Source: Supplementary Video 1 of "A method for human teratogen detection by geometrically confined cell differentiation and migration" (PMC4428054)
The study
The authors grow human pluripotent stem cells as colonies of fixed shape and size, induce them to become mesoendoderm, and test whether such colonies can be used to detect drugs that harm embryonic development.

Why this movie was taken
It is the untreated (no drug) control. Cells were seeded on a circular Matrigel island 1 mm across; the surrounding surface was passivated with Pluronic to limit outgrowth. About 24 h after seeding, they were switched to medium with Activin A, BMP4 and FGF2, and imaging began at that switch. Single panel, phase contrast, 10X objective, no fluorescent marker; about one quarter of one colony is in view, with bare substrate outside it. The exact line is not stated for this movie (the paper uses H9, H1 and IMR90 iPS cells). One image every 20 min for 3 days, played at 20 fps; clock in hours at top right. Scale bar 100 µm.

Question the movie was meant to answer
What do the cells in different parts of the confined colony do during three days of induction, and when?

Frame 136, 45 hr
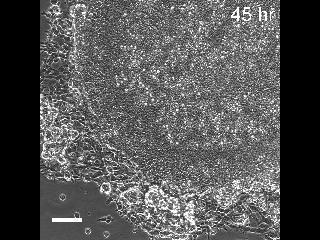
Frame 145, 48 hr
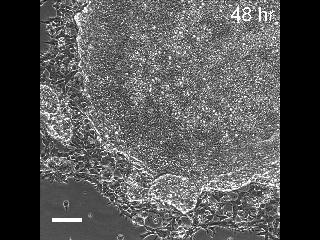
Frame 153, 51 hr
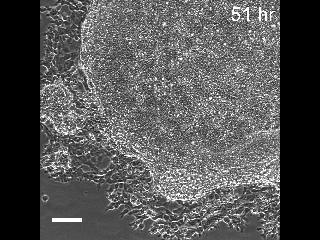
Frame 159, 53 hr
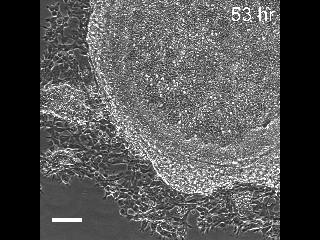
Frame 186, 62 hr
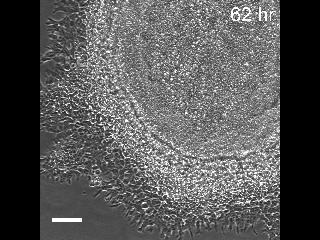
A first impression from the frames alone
The inner boundary starts at one side of the colony and spreads around it. Frames: at 48 hr a faint arc exists only in the lower interior, on the side away from the corner. It lengthens by 51-53 hr, reaches toward the flank by 55-57 hr, and returns as a nearly continuous disc edge by 68-70 hr. So it spreads around the colony as well as moving inward. Known: in circular pluripotent colonies, fate markers usually pattern by distance from the edge, in rings. Inference: a local start that propagates would be a symmetry-breaking event, for example a streak-like site of ingression or rim-derived cells entering first where the rim tissue is thickest. A fold starting at the most compressed place is an equally open alternative. Only about a quarter of the colony is visible, so an earlier start outside the view is possible.

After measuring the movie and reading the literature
Inner ring forms piecemeal, not all at once
In three filmed quarter-views of stem-cell colonies turning into mesoendoderm, the inner border of the thickening ring became visible first in a local stretch and elsewhere only later; why is untested.

What could not be tested comes first: no movie shows a whole colony, a fate marker or depth, there is one colony per condition, and several supplementary figures remained unopened. The cause is therefore untested.

What is seen: by two days of induction the rim cells are piling back inward, and the inner boundary of this thickening rim does not appear all round at once. In 3 of 3 induced colonies a local stretch shows first. Timing was measured in two; thalidomide was judged by eye. The non-induced colony shows no inner boundary in 4 of 4 sectors.

In the main movie a faint line appears at lower right at about 48 h, the bottom arc is clear by about 52-53 h, and the lower left follows at about 54 h. Nine of 18 sectors gave a believable onset. The size of the delay is uncertain. With one common cut, the lag of the lower left survives, but the lead of the lower right disappears at the stricter cut; it then rests on the faint early line. Interior sharpness is stable, so a sweeping focus change is unlikely; drift could not be measured well.

Three details of the first reading fail. The arc forms in pieces with a gap at 45-55 degrees. The line reaching the flank by 57 h is a second, outer crease. The late disc edge may be a different boundary: among seven usable angles it lies 20-40 um outside the extrapolated first arc at four, matches at two and lies inside at one.

Penicillin G, which the authors treat as harmless, gives the cleanest case: 10 of 12 sectors, starting in view at lower left and appearing later in both directions over about 5 h. This two-way spread was seen in 1 of 3 induced colonies. There the boundary appears about 115-150 um inside the dense edge, in 9 of 9 measured sectors at a similar edge position, suggesting that uneven rim retraction sets the timing. The main movie does not reproduce that rule: its left flank retracts further without showing a first arc. Detection limits, folding or a streak-like trigger remain possible.

The paper describes inward migration, a ridge and a furrow, but its kymographs follow single radial lines and its day-3 control rings are closed. Blin et al. report one-sided Brachyury patterning attributed to seeding and density, so local unevenness is unsurprising. Only the unequal timing by angle is left as new.

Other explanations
1. Propagating symmetry breaking or streak-like ingression. Tests needed: whole-colony view, live fate marker, sections; none available. For: local start in 3 of 3 induced colonies, two-way order in 1 of 3. Against: separate pieces in the main movie; first site lies lower right in one and lower left in two; day-3 control rings closed. About 10%.
2. Fold or buckling. For: furrow under the ridge in the paper, notches and parallel creases. Against: phase contrast cannot separate fold from front; no stress or depth data. About 15%.
3. Visibility and detection: the border exists all round but is seen only where thickness steps steeply or background is low. For: the arc fades and returns, a gap at 45-55 deg, 7 of 18 sectors never detected, delay shrinks with a common cut. Against: lines move inward coherently, sharpness stable, low-threshold sectors late in Penicillin G. About 20%.
4. Handling near 48 h: half-medium change daily, Penicillin G frame 142 defocused just before onset. Could trigger onset, would not explain order by angle. About 5%.

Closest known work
Nearest opened: PMC4428054 (source): same movie, inward migration, ridge and furrow. What is left as new is only the unequal timing by angle.
PMC6176930 (Blin 2018, opened at passages): mouse ES cells; T+ cells peripheral on discs, one-sided on 40% of ellipses; attributed to seeding heterogeneity and local density. Same: unevenness in confined colonies. Differs: fate position in fixed samples, not a tissue border appearing over time.
PMC5561212 (Xing 2017, opened at passages): same assay, endpoint annulus, said to be consistent; no angular onset in the passages read.
PMC5807051, PMC7728446, PMC7927627: titles/abstracts only.
Five searches found no staggered inner-border onset; they cover titles and abstracts only.

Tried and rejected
Wide-sector brightness kymographs blurred the slanted boundary. A 1.3x-null threshold gave erratic results by sector; replaced by mean+3SD, which still varies by sector, so common cuts were also read from a check. The angular kymograph for thalidomide tracked the dome edge, not the small inner arc; judged by eye. Circle fits for the colony centre were unstable, so distance from the island edge was not used. The dome-edge finder failed in many early frames and some sectors; only smooth values from about frame 145 were used. Linking the early arc to the late disc edge by extrapolation was inconsistent. A check failed to load frames.

